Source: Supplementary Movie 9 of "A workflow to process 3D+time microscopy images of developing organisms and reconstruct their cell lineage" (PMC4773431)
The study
The authors build software (BioEmergences) that detects nuclei and tracks cells in 3D time-lapse images of live zebrafish, ascidian and sea urchin embryos, and a viewer (Mov-IT) to overlay the reconstruction on raw images, then check and correct it.

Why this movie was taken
It shows manually checked tracking in a sea urchin (Paracentrotus lividus) embryo, apparently specimen Pl1 judging by the frame interval. The embryo was injected with mRNA for H2B-mCherry (nuclei, not displayed) and eGFP-HRAS (membranes) and imaged by two-photon microscopy. Grey is a single slice of the membrane channel, labelled sagittal section. A green dot marks one selected micromere, held at a fixed screen position while the slice is readjusted to follow it; any descendants are also green and may lie outside the slice. Thin yellow-orange lines are probably cell paths over neighbouring time steps. Clock in hours post fertilization, 4.39 to 9.45; about 207 s per frame. No scale bar.

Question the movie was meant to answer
Where do the selected micromere and any descendants go over time, and do the markers stay on cells?

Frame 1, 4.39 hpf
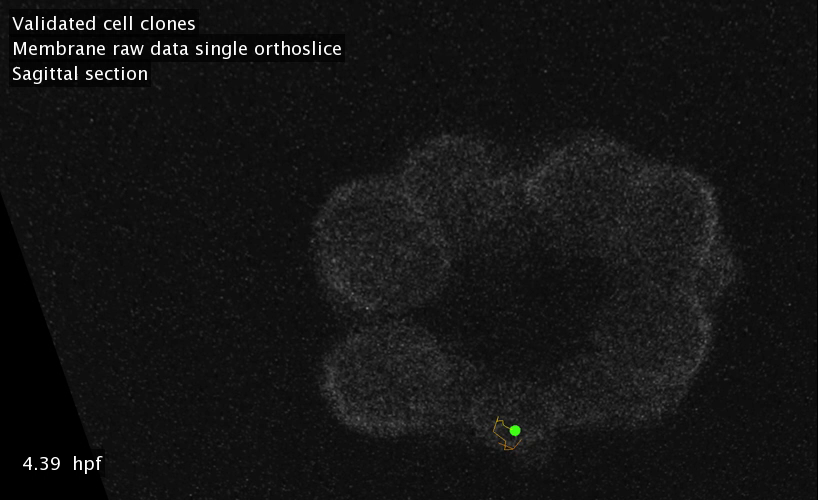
The embryo is a 32-cell *Paracentrotus lividus*, a hollow ball of blastomeres still dividing without growth. In sea urchins, the fourth cleavage is unequal at the vegetal pole: spindles pulled toward the vegetal cortex pinch off four micromeres beneath the large macromeres, while the animal half yields equal mesomeres. A second unequal division then splits each micromere into a large one, founder of the skeleton-forming mesenchyme (PMC13200730), and a small one, which contributes to the germ line (PMC4621380). That split has already happened here: the study's fate map of this same embryo shows four large and four small micromeres at this time, and its matching tracks identify the selected cell as a large micromere. The movie asks where it and any descendants go, and whether the markers stay on real cells.

At 4.39 hpf the embryo has only a few large, rounded blastomeres in section, surrounding an early blastocoel. Their bulging outlines and the open cleft between two neighbours suggest loose adhesion, before a sealed epithelium has formed. eGFP-HRAS outlines the outer surfaces only faintly, with a comparable haze inside the cells, probably because little protein has yet been made from the injected mRNA and reached the membrane. The tracked cell lies at the vegetal margin, with a small, dim protrusion beside it that is probably a small micromere. Its own borders are barely resolved, so the membrane channel supports its position only loosely.

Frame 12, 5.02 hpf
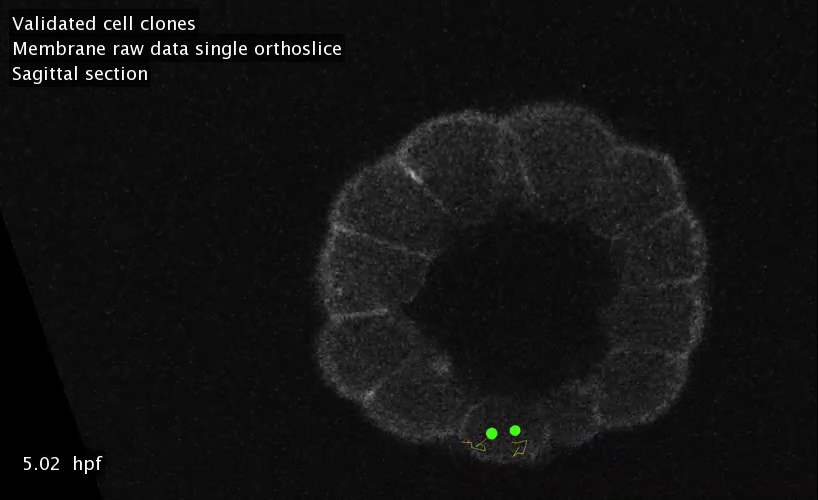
The embryo has gone through a cleavage round, with the tracked large micromere lagging behind the larger blastomeres. The large blastomeres stay round until about 4.62 hpf. Several then split: one flank cell becomes a pair by 4.73, and its neighbour elongates and follows by 4.79. The tracked cell keeps a single marker through 4.96 and has two by 5.02, about 15 minutes later, fitting the longer micromere cell cycle known in sea urchins. The two markers lie side by side in the vegetal bulge with no clear membrane between them, so the nuclei have probably separated before cytokinesis is resolved. This is not the unequal split into large and small micromeres, which came earlier. In the fate map of this embryo, the other large micromeres divide at about the same time and all their daughters stay in the large-micromere lineage.

After dividing, the blastomeres press together: the open cleft closes and rounded cells become wedges with straight shared walls around a rounder blastocoel. Adhesion is probably rising as mitotic rounding relaxes. eGFP-HRAS now outlines these contacts, consistent with accumulating membrane protein, though display contrast may also have changed.

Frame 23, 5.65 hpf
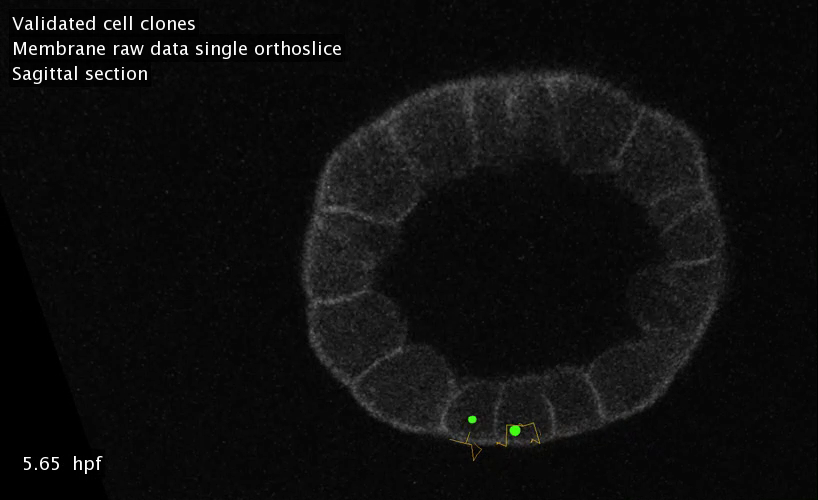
The larger blastomeres pass through another cleavage round while the tracked micromere daughters stay undivided. From 5.14 to 5.25 hpf, the blastomeres around most of the ring round up and their shared contacts shrink, as expected when mitotic cortical tension rises. A wall crosses one flank cell by 5.42, and narrower cells line the animal side by 5.65, so the larger cells have probably cycled in about 35–40 minutes. The two micromere daughters keep one marker each throughout, consistent with a slower cycle.

A membrane appears between the two daughters at 5.08–5.14, one or two frames after their markers separated, and is sharp by 5.65. This supports completed cytokinesis and marker placement in neighbouring small cells.

After dividing, the blastomeres flatten together, giving a smooth outer surface and a wider blastocoel. Mitotic relaxation and renewed adhesion could explain this, perhaps with fluid entering the cavity, though the readjusted slice may exaggerate the widening. This repeated loosening suggests that the clefts at 4.39 hpf partly reflected mitotic rounding, rather than just immature adhesion.

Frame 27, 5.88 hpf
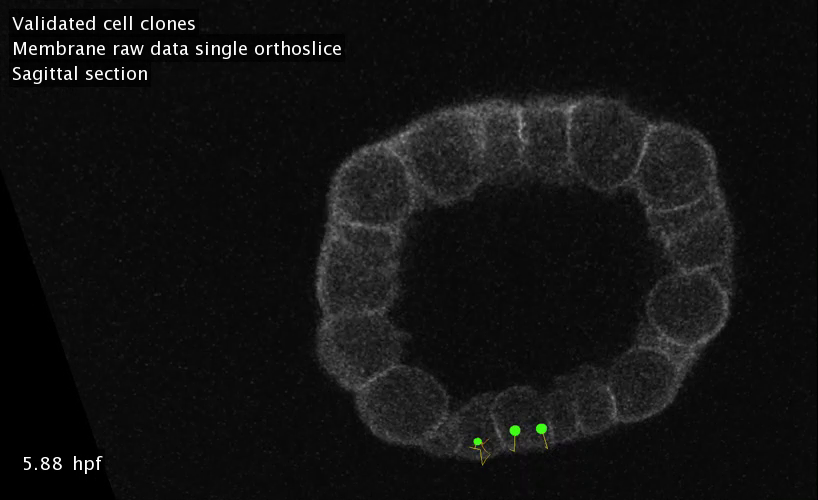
The tracked clone enters its second round of division. The central daughter keeps one marker through 5.83 hpf and has two by 5.88, about 50 minutes after its birth; no clear new wall lies between them, so nuclear separation probably precedes visible cytokinesis again. Its sister shows one marker, but this does not prove that it lags: the marker vanishes at 5.83 and returns near the edge of the slice, so a division or a second daughter could lie out of plane. In the fate map of this embryo, the large-micromere descendants divide close together, from about 5.8 hpf, so near-synchrony is the better expectation. Both daughters belong to the large-micromere lineage, and no size difference between them is convincing.

The larger blastomeres are entering another mitotic round, roughly 35–40 minutes after the last. A cell beside the micromeres is round by 5.77, and several flank and animal cells follow by 5.88, while others stay box-shaped, suggesting that synchrony is loosening. Rising cortical tension probably shrinks their contacts and scallops the epithelium. New division walls are not yet clear among them.

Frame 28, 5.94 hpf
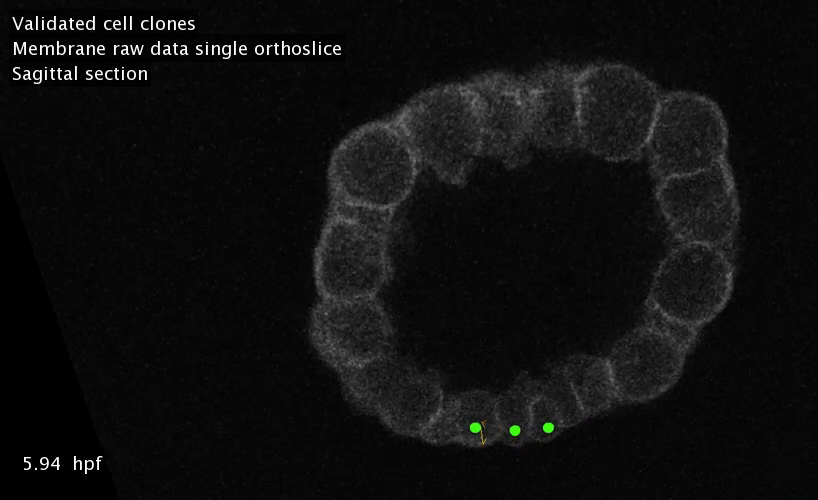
The dividing micromere daughter now appears to finish cytokinesis: a faint curved membrane lies between its two markers, which sit slightly farther apart, each in its own small cell. This supports the earlier reading that the nuclei separated first and the wall followed within about one frame, 3–4 minutes. The sister still shows a single marker, though its upcoming path, which forked in earlier frames, no longer forks here. It may therefore have divided already, with one daughter outside the slice.

The larger blastomeres go deeper into their mitotic round. Cells on both flanks and at the animal shoulders are rounder, with deeper notches between them, as expected if cortical tension is pulling them away from shared contacts. The large cell beside the micromeres has lost its circular outline and become longer, so it may be the first of this group to divide, though no wall crosses it yet. Some animal cells have ragged inner edges facing the blastocoel; this could be surface blebbing during division, but their blurred walls suggest the readjusted slice may be grazing them.

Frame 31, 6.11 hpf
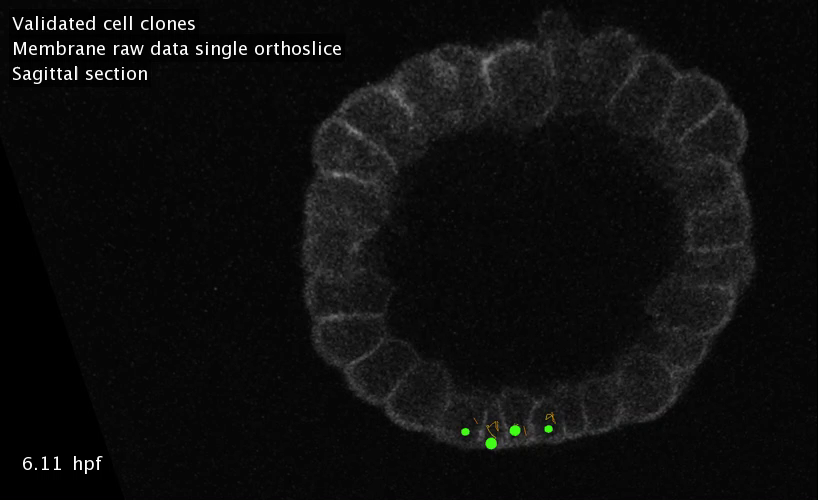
The larger blastomeres now complete their mitotic round, and the tracked clone reaches four visible cells. One round blastomere on the animal shoulder shows the sequence: it elongates by 6.00 hpf, a short bright membrane appears inside it by 6.06, and a wall reaches the blastocoel by 6.11. The wall stands perpendicular to the surface, so both daughters stay in the epithelium. The opposite shoulder is also newly paired. A flank cell, round at 6.06, is notched on its blastocoel side at 6.11, possibly by a furrow. Many other cells are box-shaped again, consistent with mitotic relaxation and renewed adhesion.

A fourth marker appears beside the other micromere descendants at 6.11, most likely because a daughter of the sister cell has entered the slice. In the fate map of this embryo, the large-micromere descendants have risen from eight to about sixteen by 6.00, so the sister probably divided nearly together with the tracked cell. The small micromeres also divide in this interval, reaching eight by about 6.00; other work reports one division of these cells within the vegetal plate (PMC4621380).

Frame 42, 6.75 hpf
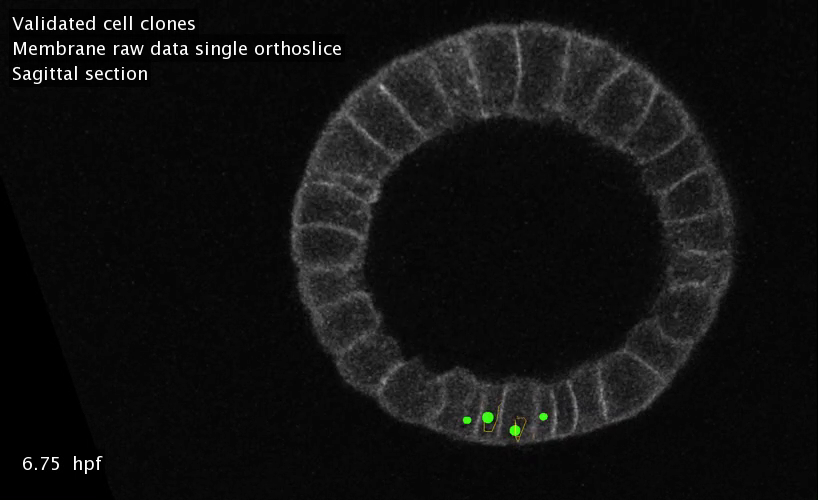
The embryo tightens into a smooth blastula epithelium between mitotic rounds. The notched flank cell of 6.11 hpf probably finishes cytokinesis, with new walls crossing that region by 6.34. By about 6.5, most cells have straight lateral walls and an even blastocoel surface, and the scalloped outline is nearly gone. Renewed lateral adhesion could produce this as mitotic tension falls. The cavity does not clearly widen, so swelling is not needed to explain the smoothing.

The next mitotic round then appears to begin near the vegetal side. Flank cells beside the micromere clone round up and bulge into the blastocoel at 6.63–6.75, while animal cells stay tall and box-shaped. This is about 45–50 minutes after the last rounding, hinting at a lengthening cycle. Vegetal-to-animal mitotic gradients are known in sea urchins, but one slice cannot establish a wave.

The four clone members stay together in the vegetal wall without dividing; clearer membranes around these slender cells broadly support the marker placement.

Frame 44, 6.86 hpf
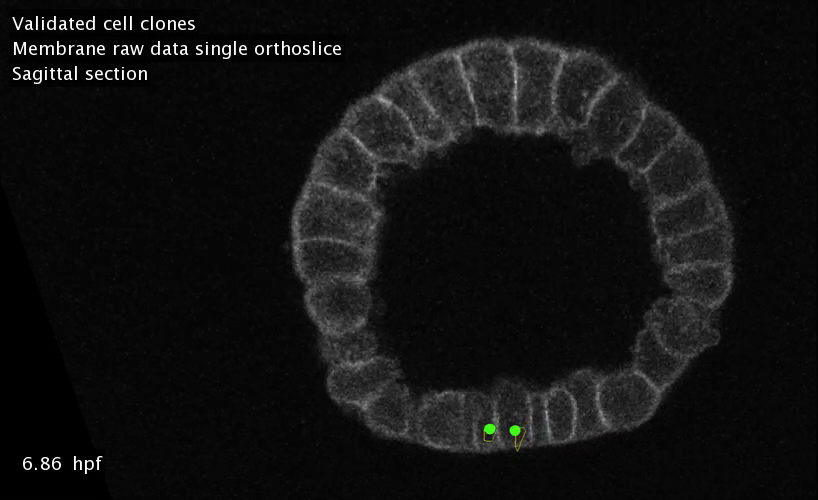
The mitotic round now spreads from the vegetal flanks toward the animal side, loosening the epithelium again. A flank cell is nearly circular by 6.80 hpf, while the animal shoulders stay mostly box-shaped; by 6.86 the shoulder cells have curved walls and bulge outward, yet the cells at the animal pole keep tall, straight contacts. This order strengthens the earlier hint of a vegetal-to-animal gradient, though the slice shifts between frames. Rising cortical tension probably shrinks lateral contacts and turns the smooth ring scalloped within about 7 minutes. One flank cell protrudes with a ragged outer edge, possibly blebbing during division, but no furrow is resolved.

The micromere descendants and their slender neighbours largely stay out of this rounding, forming a flatter vegetal wall between swollen flank cells. Only two of the four markers remain visible. The other two cells most likely lie outside the readjusted slice, so neither death nor departure from the wall is supported.

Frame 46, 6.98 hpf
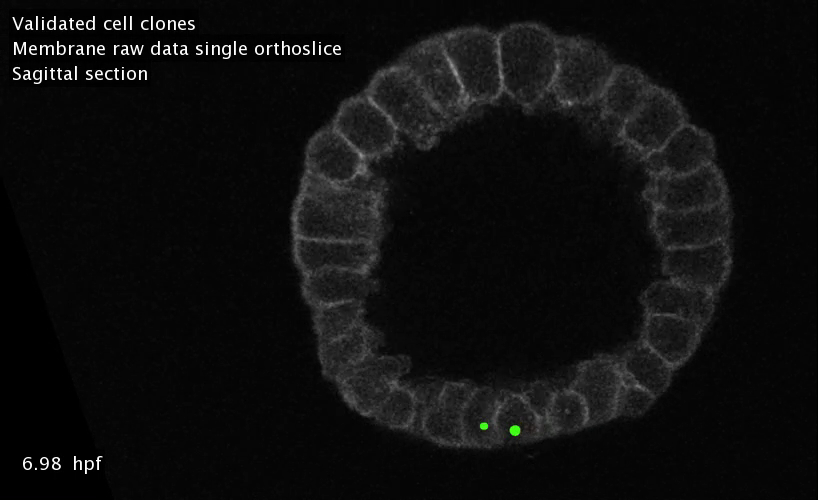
The mitotic round reaches the animal pole while the vegetal flanks begin to come out of it. At 6.92 hpf the pole cells still share tall, straight walls; by 6.98 one has swollen outward with rounded sides, and the shoulder cells beside it are rounder and separated by deeper notches. On one vegetal flank, a wall lies where the ragged, swollen cell was at 6.86, so that cell has probably divided; the opposite flank now has smaller, flatter cells in place of a large round one. This order supports the vegetal-to-animal gradient, but some equatorial cells stay box-shaped between rounded neighbours, so the timing is patchy.

The micromere clone may now be joining in. The tracked cell, slender at 6.86, sits in a domed, rounded outline at 6.98, and a nearby vegetal cell is also round. Mitotic entry is plausible about an hour after the clone's last divisions, although the shifting slice could also change these profiles. Neither visible marker has doubled.

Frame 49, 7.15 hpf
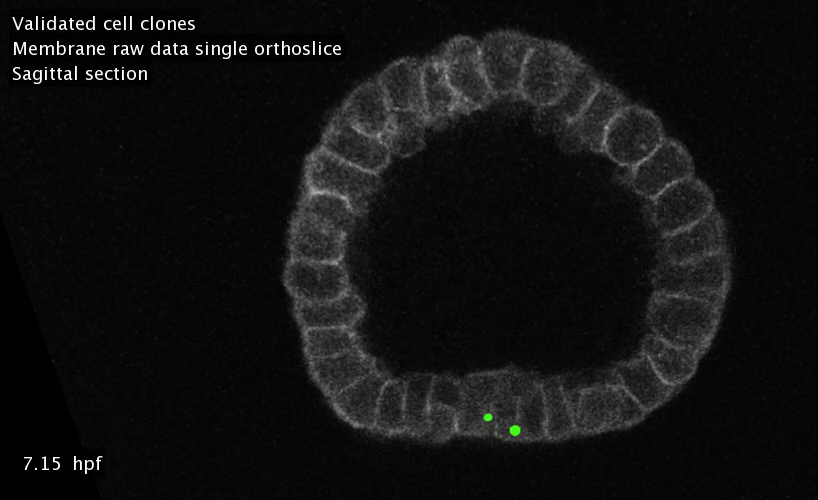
The mitotic round now passes through the animal half while the vegetal side re-forms a tight epithelium. Animal and shoulder cells become nearly circular at 7.03-7.09 hpf, and by 7.15 narrower cells with additional walls lie around the pole and on one shoulder, so several have probably divided. An equatorial flank cell that was box-shaped at 7.03 rounds up at 7.09, and a shorter pair of cells lies there by 7.15. Rounding to division thus seems to take only one or two frames. Timing is still patchy: a cell near the vegetal flank is circular at 7.09, and an animal-shoulder cell still is at 7.15. One cell bulges into the blastocoel beneath the divided shoulder, perhaps a daughter that has not yet flattened or a neighbour cut obliquely.

The tracked micromere shows no confirmed division, so mitotic entry remains unproven. At 7.03-7.09 its marker sits at the outer edge of a small domed profile, but slender, straight walls surround it by 7.15. The second marker disappears and then returns, most simply a clone member leaving and re-entering the slice.

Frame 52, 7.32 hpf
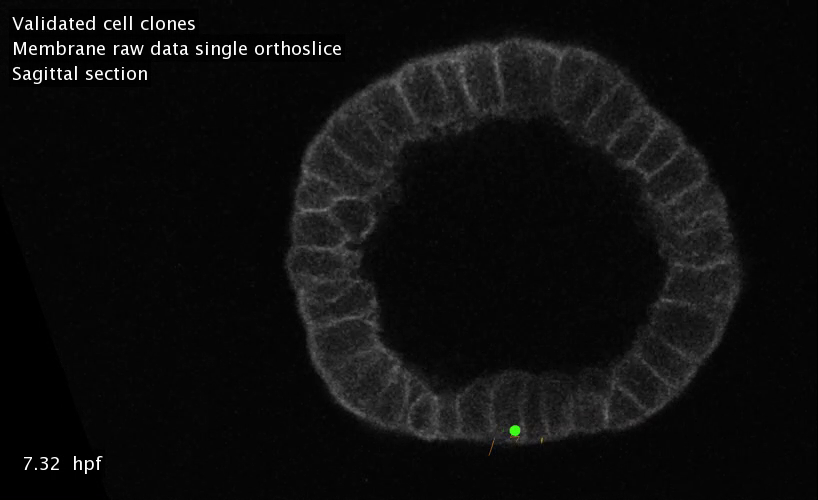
The embryo finishes most of this mitotic round and draws its daughter cells back into a smooth epithelium. The circular animal-shoulder cell of 7.15 hpf gives way to irregular internal membranes at 7.21 and narrower paired cells by 7.26-7.32, so it has probably divided. Cells near the animal pole are still round at 7.26, but tall, straight-walled cells replace them at 7.32, probably as falling cortical tension lets lateral contacts lengthen.

One equatorial flank finishes later: a cell is circular at 7.21, and irregular membranes fill that region at 7.26. At 7.32 a rounded cell lies on the blastocoel side of its neighbours. It may be a daughter not yet reinserted, or an oblique cut. The similar bulge beneath the shoulder at 7.15 is gone by 7.21, which suggests such profiles are transient or slice-dependent.

The tracked micromere shows no division. It stays among slender cells in a vegetal wall that now domes slightly inward; its visible companion has left the slice.

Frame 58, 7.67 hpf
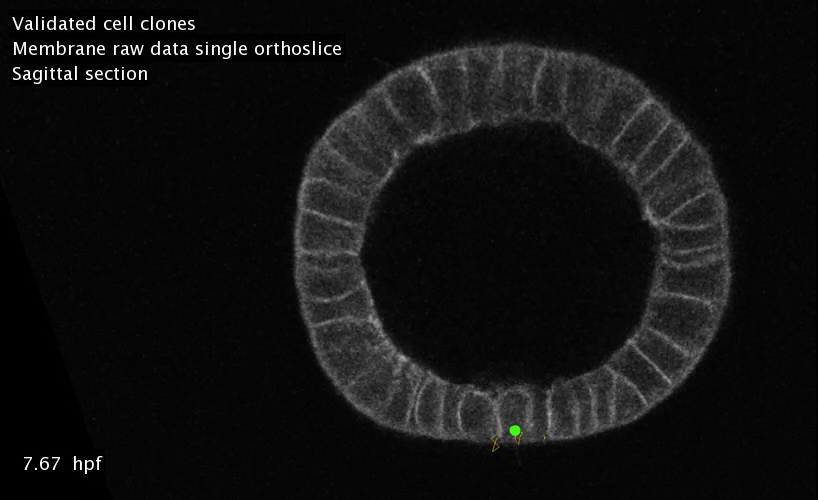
The embryo uses the pause between mitotic rounds to complete its epithelium. By 7.49-7.55 hpf most flank and animal cells have straight lateral walls spanning the full thickness, and the outer notches are gone. The ragged blastocoel surface also becomes smooth and sharply outlined, probably as relaxed daughters extend their lateral adhesions and settle their basal ends in line. The rounded cell on the blastocoel side at 7.32 is no longer distinct by 7.44, so it either reinserted or left the slice. The cavity does not clearly widen, so remodelling of cell contacts explains the smoothing better than swelling.

The vegetal wall flattens, losing its inward dome by about 7.5; that dome was therefore transient or slice-dependent, not early invagination. At 7.67 the tracked cell and a neighbour show arched, rounded profiles between slender cells. They may be starting the next mitotic round, nearly an hour after the vegetal flanks last rounded, but one frame cannot exclude an oblique cut. The marker remains single, so no division is confirmed. A faint strand extends from the outer surface beneath the tracked cell at 7.61–7.67, perhaps an early cilium.

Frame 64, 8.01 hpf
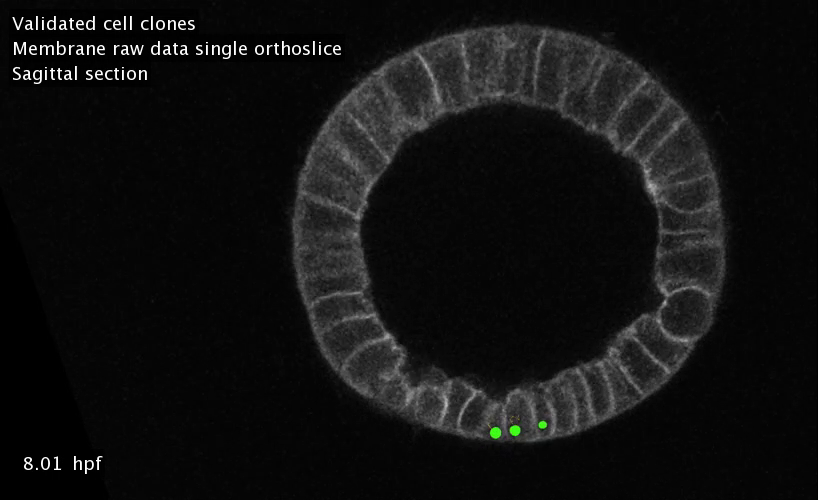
The embryo begins another mitotic round, again from its vegetal side. One vegetal-flank cell is box-shaped at 7.84 hpf, rounds from 7.90 and is almost circular by 8.01, squeezing its neighbours. On the opposite flank, cells now bulge with ragged blastocoel edges, while animal cells stay tall and straight-walled. This repeats the vegetal-first order, about 70 minutes after these flanks last rounded, and supports a lengthening cycle.

Two cells beside the tracked micromere pass through compact, rounded profiles at the outer surface: one at 7.78–7.84, the other at 7.95. A marker accompanies each, though the second lies on the embryo's outer edge at 7.95, so its placement is less secure; both cells look more slender a frame or so later. Mitotic rounding near the apical surface, then re-elongation, could explain this, but so could the shifting slice. The three visible markers do not prove division, since the clone already had four members. The tracked cell keeps its arched profile and single marker, which weakens my suggestion that it was entering mitosis at 7.67.

The strand beneath the tracked cell is clearest at 7.72–7.78, strengthening the case for a cilium.

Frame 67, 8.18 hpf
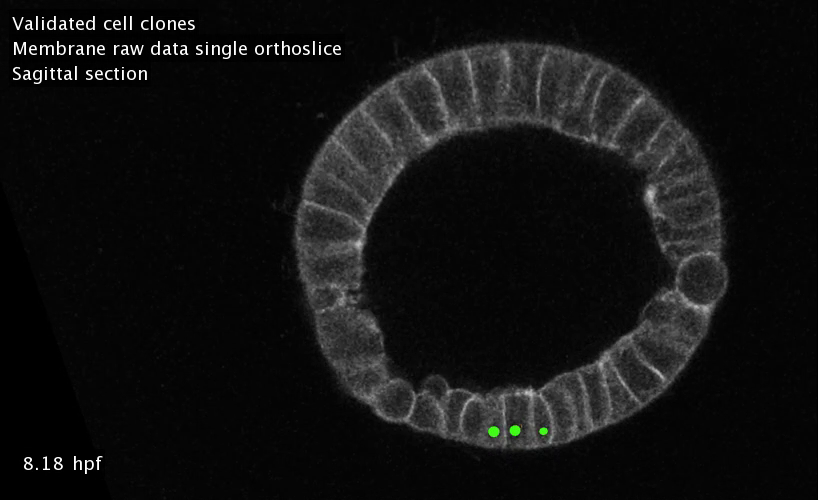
The mitotic round moves up the vegetal flanks toward the equator, one cell after another. The flank cell that was circular at 8.01 hpf stays round at 8.07 while its animal-side neighbour swells. By 8.13 irregular small profiles replace the first cell, which has probably divided, and the neighbour is round; at 8.18 it is a near-perfect sphere bulging from the outer surface. Rounding to division thus again takes only a few frames. On the opposite flank, swollen cells with ragged edges appear by 8.13, with small round cells nearer the vegetal wall, perhaps dividing cells or new daughters. Animal cells remain tall and straight-walled, so the vegetal-first order holds.

The tracked micromere and its two visible relatives stay undivided in slender columns. The tracked cell's arch straightens without a division, further evidence against mitotic entry at 7.67.

Faint hair-like strands beyond the outer surface at 8.13–8.18 may be early cilia, whose membranes eGFP-HRAS could label, but they are too dim to be sure.

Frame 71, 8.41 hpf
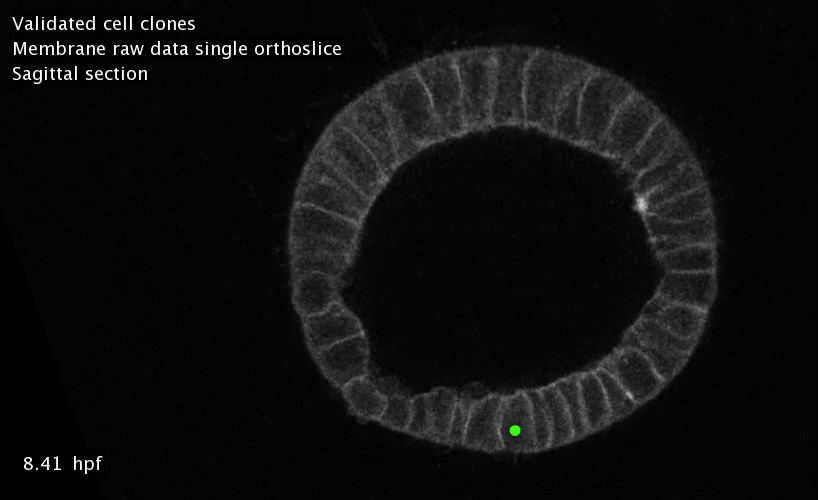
The embryo continues dividing along both vegetal flanks and quickly folds finished daughters back into the wall. The spherical equatorial cell stays round through 8.24 hpf. Irregular small profiles replace it by 8.30, and at 8.36 a wall spans the epithelium there, perpendicular to the surface, with the outer bulge gone. Cleavage thus takes about one frame, and flattening one or two more, probably as cortical tension falls and lateral adhesion returns. On the opposite flank, a wall crosses the swollen cell from 8.24 and is sharp by 8.36–8.41. The round is not over there: a cell nearer the vegetal wall bulges outward with a ragged outline at 8.36 and is round at 8.41, when the divided cell's animal-side neighbour is also round. Animal cells stay tall.

Part of the vegetal wall keeps small domes on its blastocoel side, perhaps unsettled daughters or basal blebs; they do not show ingression. The tracked micromere remains undivided in a slender column, and its relatives' markers disappear, most simply because they have left the slice.

Hair-like strands persist outside the animal side, strengthening the case for cilia, though still faintly.

